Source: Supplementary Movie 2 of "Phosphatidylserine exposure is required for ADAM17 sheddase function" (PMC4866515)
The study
The authors work on ADAM17, a cell-surface protease that cuts proteins off the plasma membrane, and on phosphatidylserine (PS), a lipid normally kept in the inner leaflet of that membrane. They ask whether the two are connected, using several cell types and stimuli known to activate ADAM17.

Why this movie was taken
It is one of a set testing single ADAM17 stimuli on live cells. Human HaCaT keratinocytes are given ionomycin (1 µM), a calcium ionophore. pSIVA in the medium (green) does not enter cells and fluoresces only when bound to lipid bilayers; it reports PS in the outer leaflet. The grey image appears to be transmitted light. One panel, confocal, 60x oil objective with 2x zoom, 37 °C, an image every 30 or 60 s. The printed clock runs from 00:00 to 45:00, apparently min:s. Cells were pre-incubated for 15 min before stimulation; whether the clock includes this, and when ionomycin was added, is not stated. The scale bar is unlabelled (10 µm in the matching figure).

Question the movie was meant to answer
Does the pSIVA signal on these cells change over the recording, and if so when, where and for how long?

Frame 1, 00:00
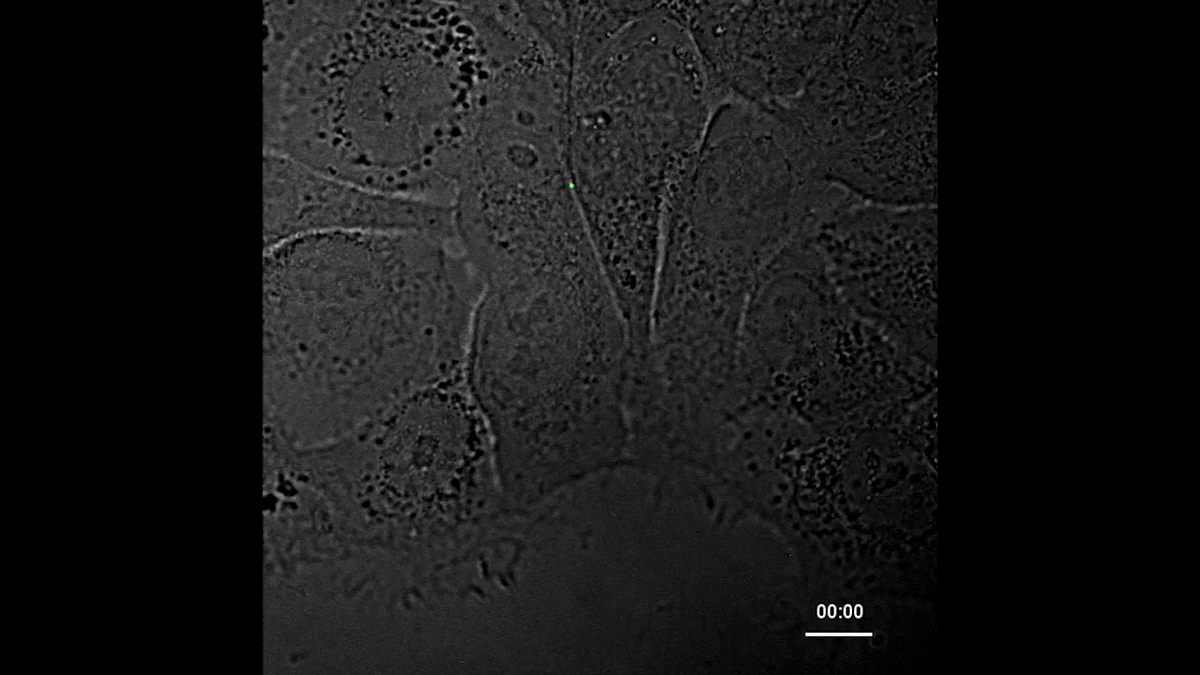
These HaCaT keratinocytes are at rest with their membrane asymmetry largely intact: pSIVA, which lights up only on exposed PS, is nearly absent from the whole sheet. The exception is one small spot, with a fainter one nearby, on a border between two cells; it could be a local patch of exposed PS, a shed vesicle or a membrane fragment.

The cells form a spread epithelial sheet, joined along ridged borders, with large nuclei ringed by dark granules (probably lipid droplets or other vesicles). At the sheet's free edge, they extend thin lamellae with small folds, probably ruffles, over the bare substrate.

In other cells, ATP-driven flippases keep returning PS to the inner leaflet, while calcium-activated scramblases such as TMEM16F (ANO6) stay mostly closed. Ionomycin carries calcium into the cytosol, which should open scramblases and inhibit flippases, letting PS reach the surface. ADAM17 sits in that same membrane, and the wider study asks whether exposed PS is linked to its activity; this movie reports only the lipid. Because pSIVA binding is reversible, it can in principle show PS return as well as appear. Whether ionomycin is already present at 00:00 is not stated, but these cells show no widespread response yet.

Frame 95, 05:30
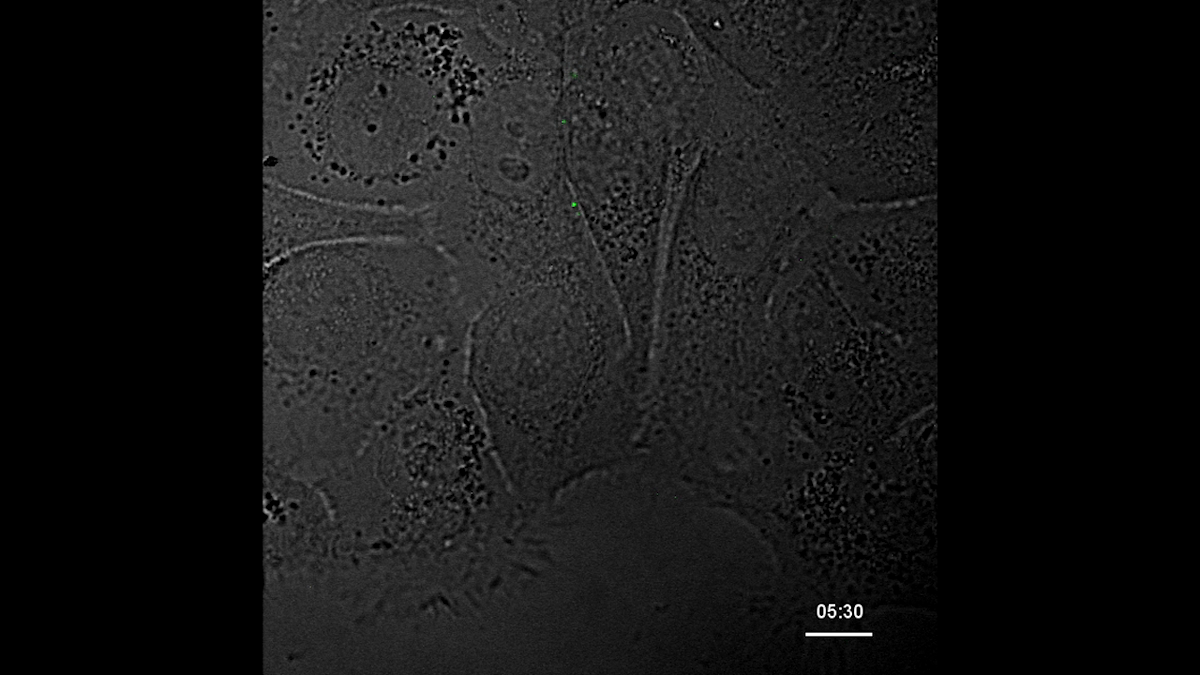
The keratinocytes still keep PS almost entirely on the inner side of their membranes: after 5.5 min, pSIVA shows no continuous rim on any cell. The bright spot on the shared border persists and moves with the neighbouring cells, so it probably belongs to that junction or is stuck to it. The faint spot seen beside it at the start also persists, and one new weak spot appears further along the same border from about 03:30. These could be local PS exposure or attached vesicles, and are too sparse to count as a scramblase response.

Strongly pSIVA-positive bodies appear at 02:30 and 04:00, over cells or bare substrate, and each is gone by the next image, probably drifting debris from dying cells. They suggest that the probe is present and able to bind, so the dark cell surfaces more likely reflect little exposed PS.

The cells are motile: the sheet as a whole creeps about 1 µm toward its free edge while marks on the bare substrate stay put, granules move from image to image, and folds and ribs in the lamellae keep changing, probably through actin turnover. Either ionomycin has not yet been added, or its calcium signal has not yet produced widespread scrambling.

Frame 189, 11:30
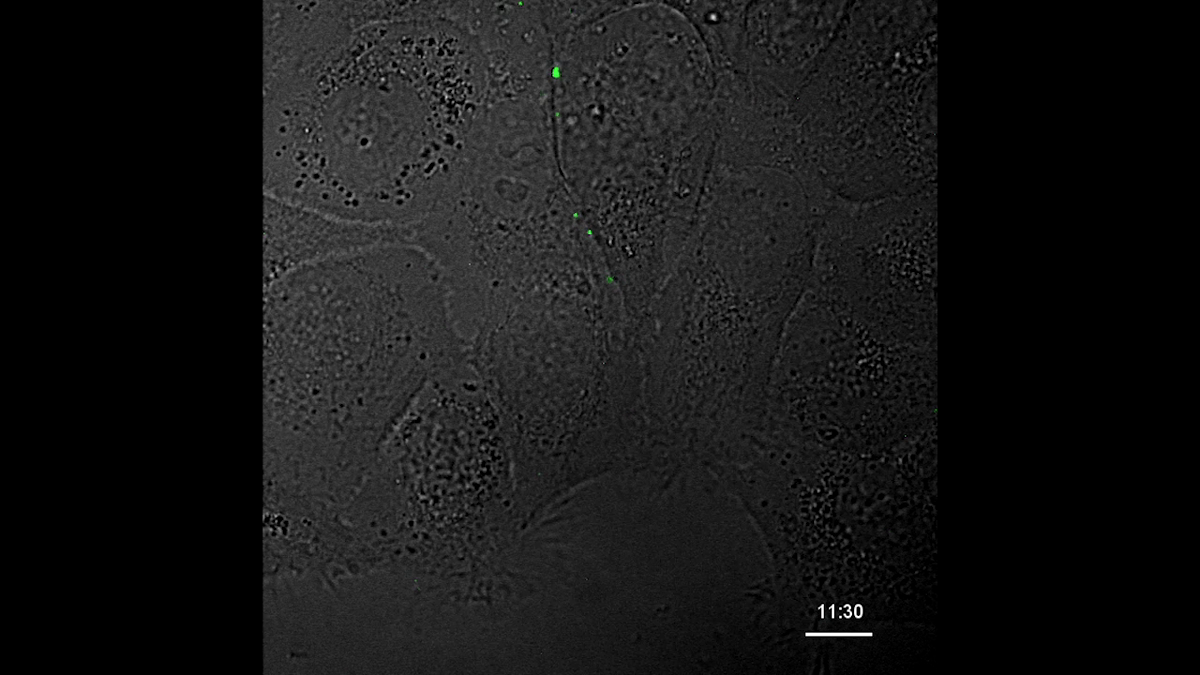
PS exposure is now building at a few points along one keratinocyte border, while the rest of the sheet keeps its asymmetry. One of the two weak spots noted earlier strengthens by 06:30, grows until about 08:30 and then stays bright, becoming the strongest pSIVA site. The original spot gains a close neighbour by about 07:30, another appears further along the border by about 09:00, and a small one shows intermittently on a cell near the top edge.

This persistence and growth favour membrane tied to the border over passing debris. Local calcium-driven scrambling or budding vesicles could explain it, but so could a damaged fragment taking up more probe. No cell has a continuous rim, so a general ionomycin response is still not evident.

The cells keep creeping toward the free edge and their granules keep shuffling, so motors and cytoskeleton remain active, and the edge lamella reorganises into fine radiating ribs. The tall central ridge and several other borders lose relief. Marks on the bare substrate change focus slightly over the same minutes, so slow focus drift probably explains part of this, with flattening of the cells as the alternative.

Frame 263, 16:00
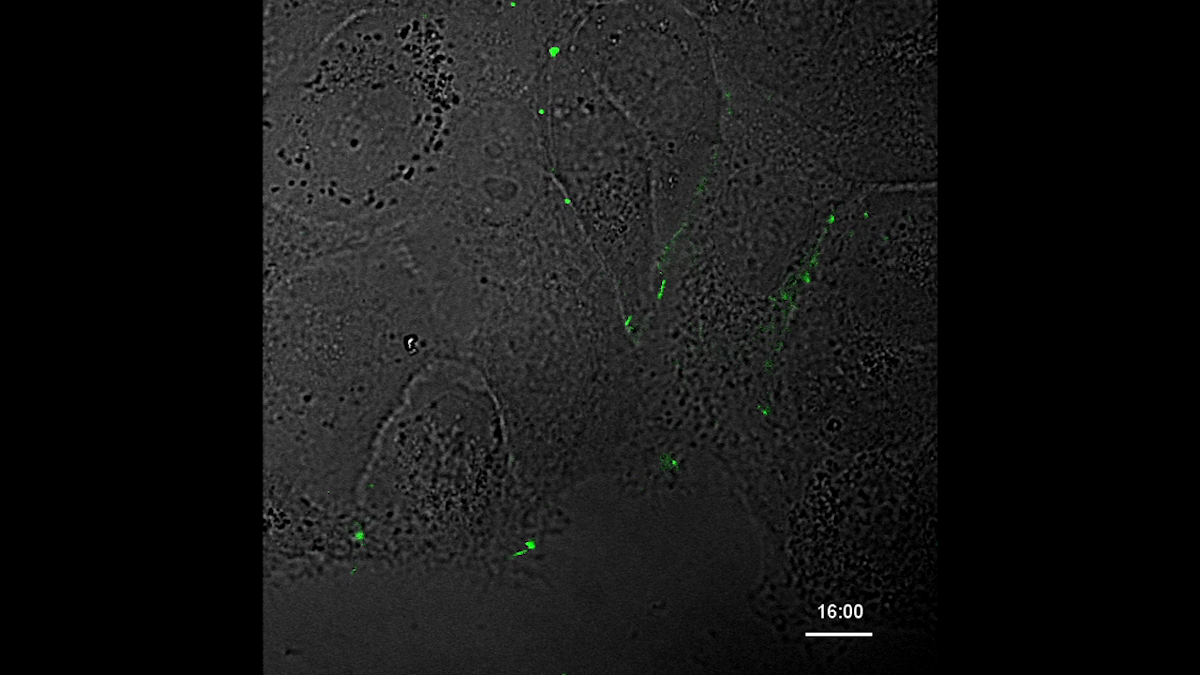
The keratinocytes now begin a multi-site PS response, and its onset is abrupt. Until 14:30 the sheet keeps its asymmetry, with pSIVA limited to spots that wax and wane. At 15:00 the whole field, substrate marks included, jumps by almost 1 µm and is refocused, as if the dish had been handled; ionomycin was probably added then, which fits a clock that includes the pre-incubation. At 15:30 only faint new signal shows, but by 16:00 pSIVA marks dotted lines and short streaks along several cell borders, with patches at the free edge. Calcium-activated scrambling within about a minute is then likely, so the earlier border spots were probably baseline PS or attached fragments.

The cells also freeze inside. Granules that moved between every pair of images up to 14:30 nearly stop by 16:00, most clearly in the granule-ringed cell, and the sheet's creep toward the free edge ends. In other mammalian cells, ionomycin halts organelles and strips cortical actin within a minute through the formin INF2 (PMC5140269), so the freeze probably reports calcium entry. The lamella loses its radiating ribs and nearby cytoplasm looks coarser, in keeping with cytoskeletal change.

The PS response is still patchy: most surfaces stay dark, and folded membrane may strengthen the border signal. The large positive body over bare substrate at 15:30 is probably debris.

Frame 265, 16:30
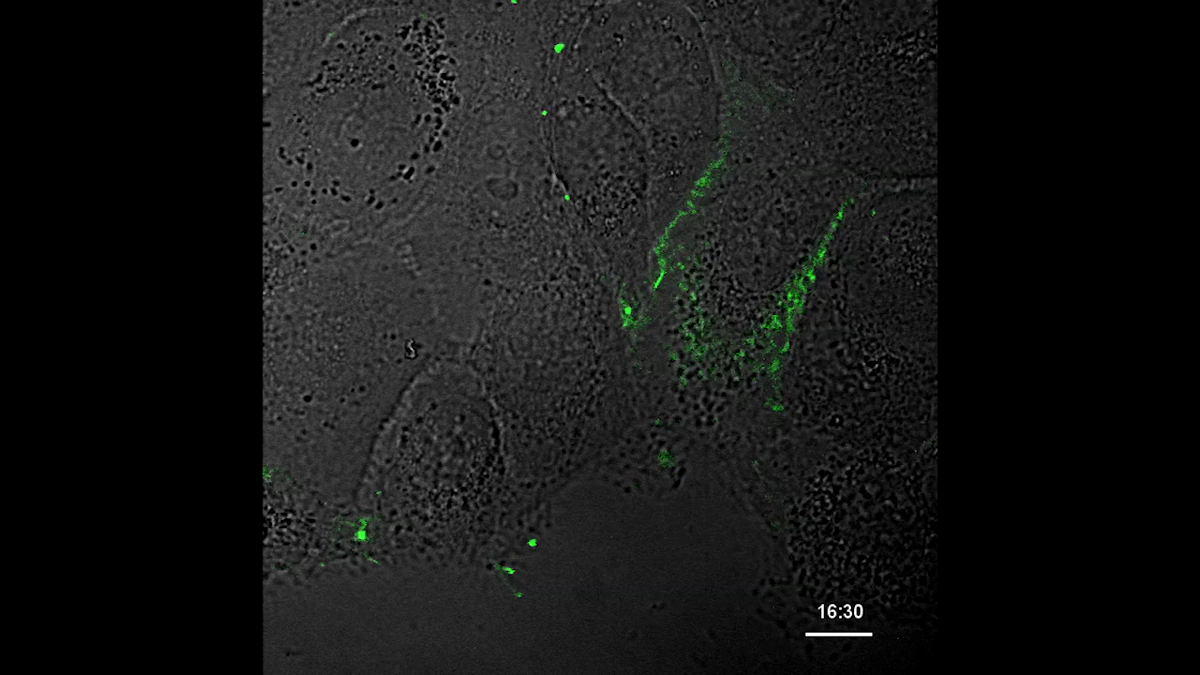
PS exposure now spreads quickly over one central keratinocyte. Within 30 s, the dotted pSIVA lines along its two flanking borders brighten and nearly join up, and a patchy mesh appears between them over its granular cytoplasm toward the free edge. The borders led and the broader surface followed, perhaps because scrambling starts there, or because stacked membrane there makes weak exposure detectable first. This speed favours an open calcium-activated scramblase; blocking flippases alone would probably act more slowly. Since pSIVA stays outside intact cells, the mesh probably marks folded outer membrane, although probe leaking into a damaged cell could look similar.

The response differs between cells: the granule-ringed cell at upper left stays dark although its granules have already stopped moving. Calcium has therefore probably reached it, and its delay more likely lies in how high calcium climbs or how readily its scramblases open. The old spots on the neighbouring border barely change, which supports their being separate from the drug response. At lower left, a cell at the free edge starts its own response as its small patch spreads, while thin positive strands now lie beyond the margin, either retraction fibres or debris.

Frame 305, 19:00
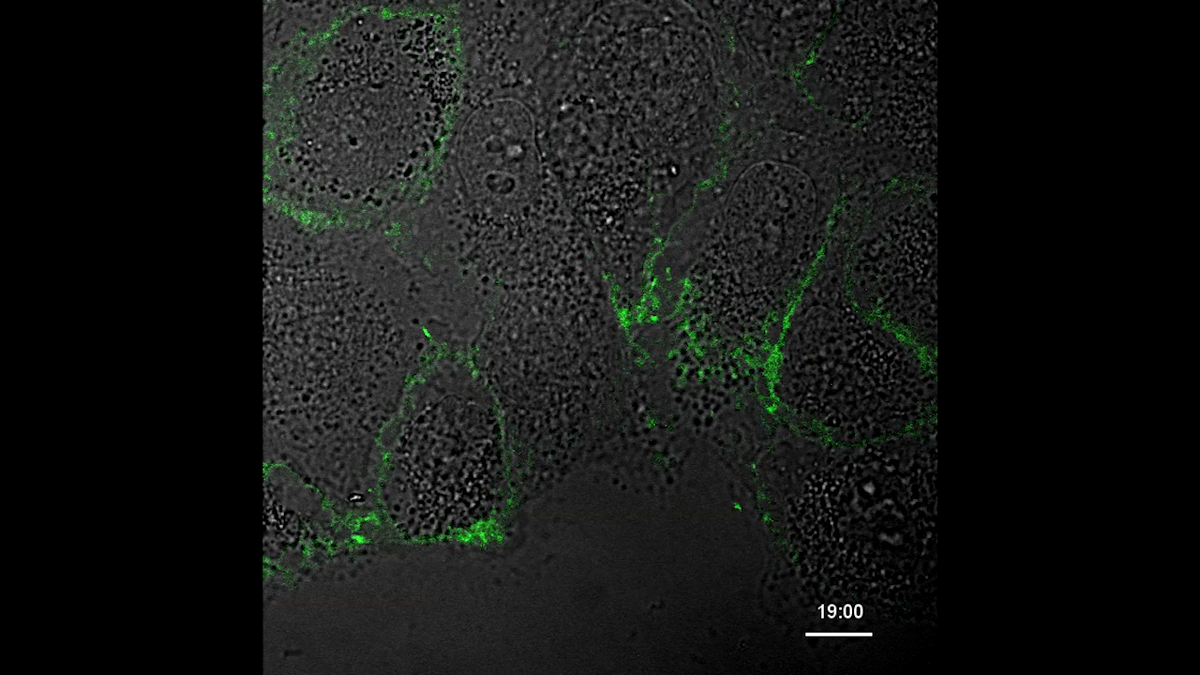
PS exposure now spreads from one keratinocyte to much of the sheet, with each cell responding on its own schedule. The lower-left cell and the cells to the right gain rims around 17:00–17:30. The dome-shaped cell at the free edge lights first along its outer margin at 17:30 and is nearly encircled by 19:00, brightest at its outer corner. The granule-ringed cell follows at about 18:00, roughly two minutes after its granules froze, so its earlier darkness was delay rather than resistance. Different calcium loads or scramblase levels could explain the stagger. Cytoplasm and nuclei stay largely free of pSIVA, which favours surface PS over probe leaking into ruptured cells.

By 19:00 organelles are almost still throughout the sheet, so the arrest is general and lasts minutes. The usual calcium-triggered actin reset reverses within minutes in other cells (PMC5140269); sustained calcium probably prevents that here. Cytoplasm coarsens in several cells, possibly from swelling or vesiculation.

The early responder's left border is already thinning by 18:00–19:00 while other rims brighten. This could be PS returning inward or membrane loss; general bleaching fits less well, and substrate marks keep the same focus. The old border spots fade out from 18:00, and the strands beyond the margin are already gone by 17:00, making debris more likely for the strands.

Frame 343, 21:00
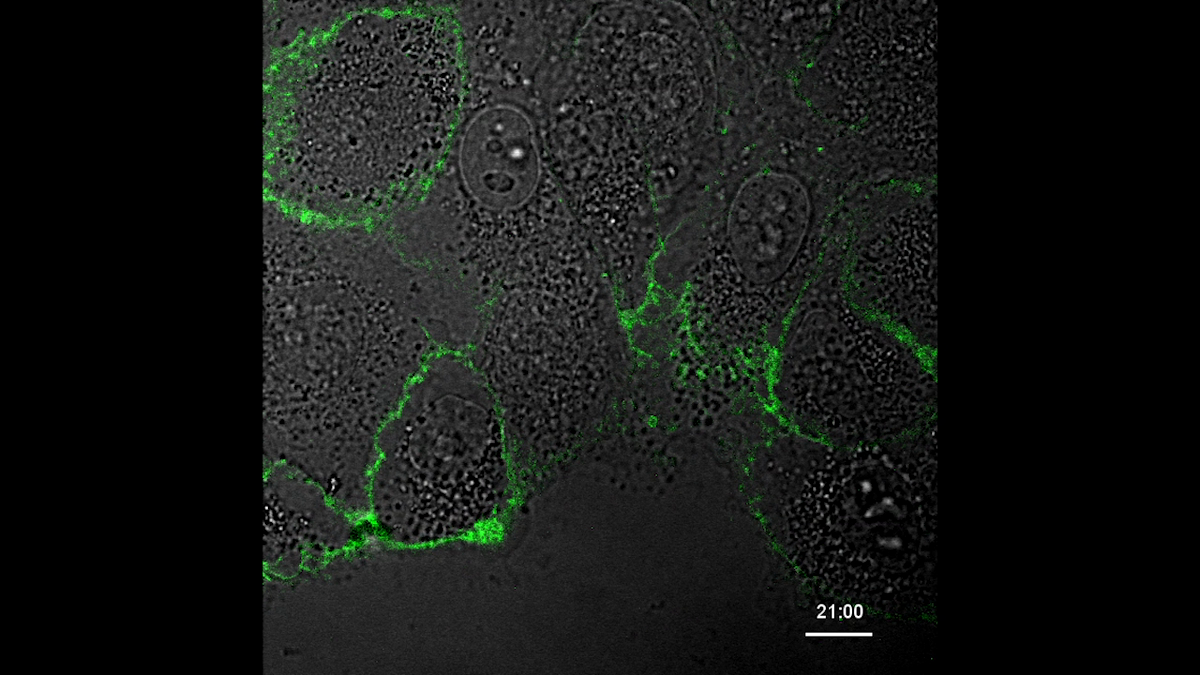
The PS response is consolidating in the later-responding keratinocytes while it weakens at some early sites. The dome-shaped cell's dotted rim joins into an almost continuous pSIVA line by about 20:00–20:30, and the granule-ringed cell and the small lower-left cell roughly double their edge signal. The dome cell's right-hand neighbour gains faint speckles along its free margin, and the lower-right cell's outer edge becomes more marked. Scramblases probably remain open here, letting PS accumulate faster than flippases can return it.

Meanwhile, the straight border beside the right-hand cell begins to thin, chiefly at its upper end, and the central cell's upper right border fades, although its mesh persists. Local PS return or membrane rearrangement is possible.

Nuclear envelopes and nucleoli become distinct over the same minutes, and the central cell's nucleus narrows from about 14 to 12 µm between 20:00 and 21:00. Marks on the bare substrate keep the same focus, so the nuclei themselves are probably changing, contracting or rounding as the cytoskeleton lets go of them.

A small pSIVA-positive ring persists near the central free edge from 20:00, probably a PS-exposing bleb or vesicle. Nuclei remain unlabelled, with no clear sign of rupture.

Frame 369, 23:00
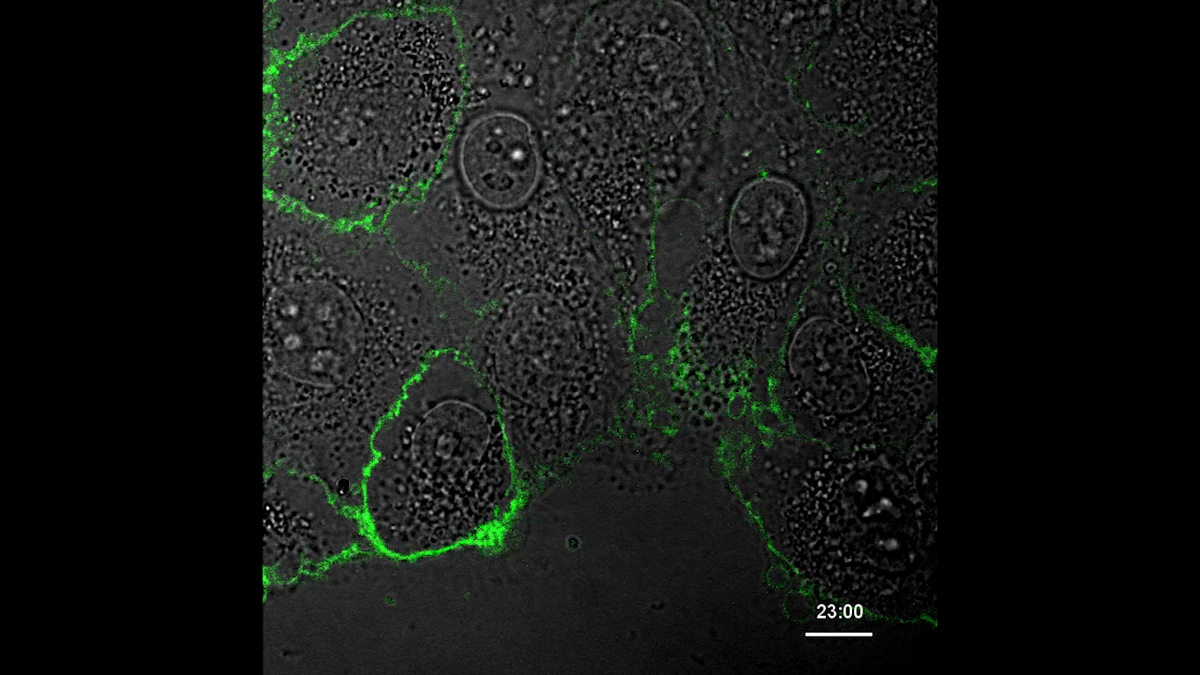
The keratinocytes now combine sustained PS exposure with blebbing. The dome-shaped cell's rim thickens steadily into a smooth, bright pSIVA line as its lower margin bulges outward, and by 23:00 a faint halo protrudes beyond its bright outer corner, probably a bleb. Two pSIVA-ringed spheres appear on the lower-right cell's free margin by 22:30, and more rings form near the central free edge. High calcium probably weakens the attachment of membrane to cortical actin, letting pressure push out PS-exposing blebs. Small, weakly positive bodies over bare substrate at 23:00 could be shed vesicles or debris.

Beside the central cell's nucleus, a smooth, organelle-free bulge swells from about 21:30 to some 7 µm wide, with a thin pSIVA line along its dome; it is probably a large bleb pressing against neighbouring cells.

The central cell's right border loses nearly two-thirds of its pSIVA between 21:00 and 23:00 and its mesh weakens, while a new patch spreads over the lower-right cell's inner corner from about 22:00. PS exposure is thus shifting between sites, not falling everywhere. Nuclei keep contracting as their outlines sharpen, while substrate marks barely change focus, so cell and nuclear shape change explains this better than focus drift. Nuclei remain unlabelled.

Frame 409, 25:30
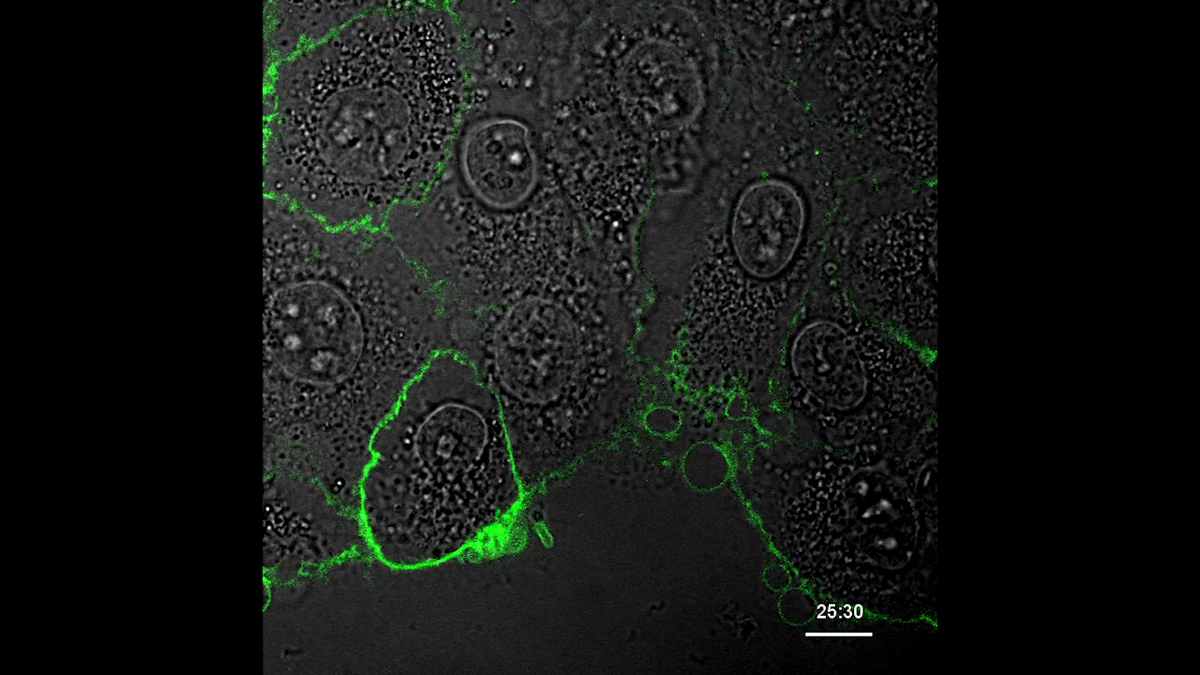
The keratinocytes are now driven more into blebbing, and their blebs grow without retracting. At the central free edge, the PS-positive patch at the lower-right cell's inner corner opens into a thin pSIVA-ringed sphere at 23:30, which swells from about 3 to 7 µm across by 25:30. An oval ring beside it sharpens, and the two spheres on the lower-right cell also enlarge, the bigger one from about 4.5 to 5.7 µm. In other cells, blebs usually retract within a minute or two as cortical actin reassembles; sustained calcium probably prevents that here. The unlabelled interiors fit PS on a closed outer membrane.

The smooth, organelle-free bulge beside the central cell's nucleus widens from about 7 to 11 µm and keeps its thin pSIVA-lined dome, which supports a large bleb. The dome-shaped cell's corner halo becomes a brighter, multilobed cluster as its lower margin edges outward, again supporting a bleb. A pSIVA-lined body appears beside it at 23:30 and lengthens into a tube, either membrane being drawn out or the body seen drifting at 23:00, now caught and tilting.

The central mesh and the granule-ringed cell's right rim fade while that cell's nucleus comes into view and nuclei continue to shrink. PS return and altered cell shape both remain plausible.

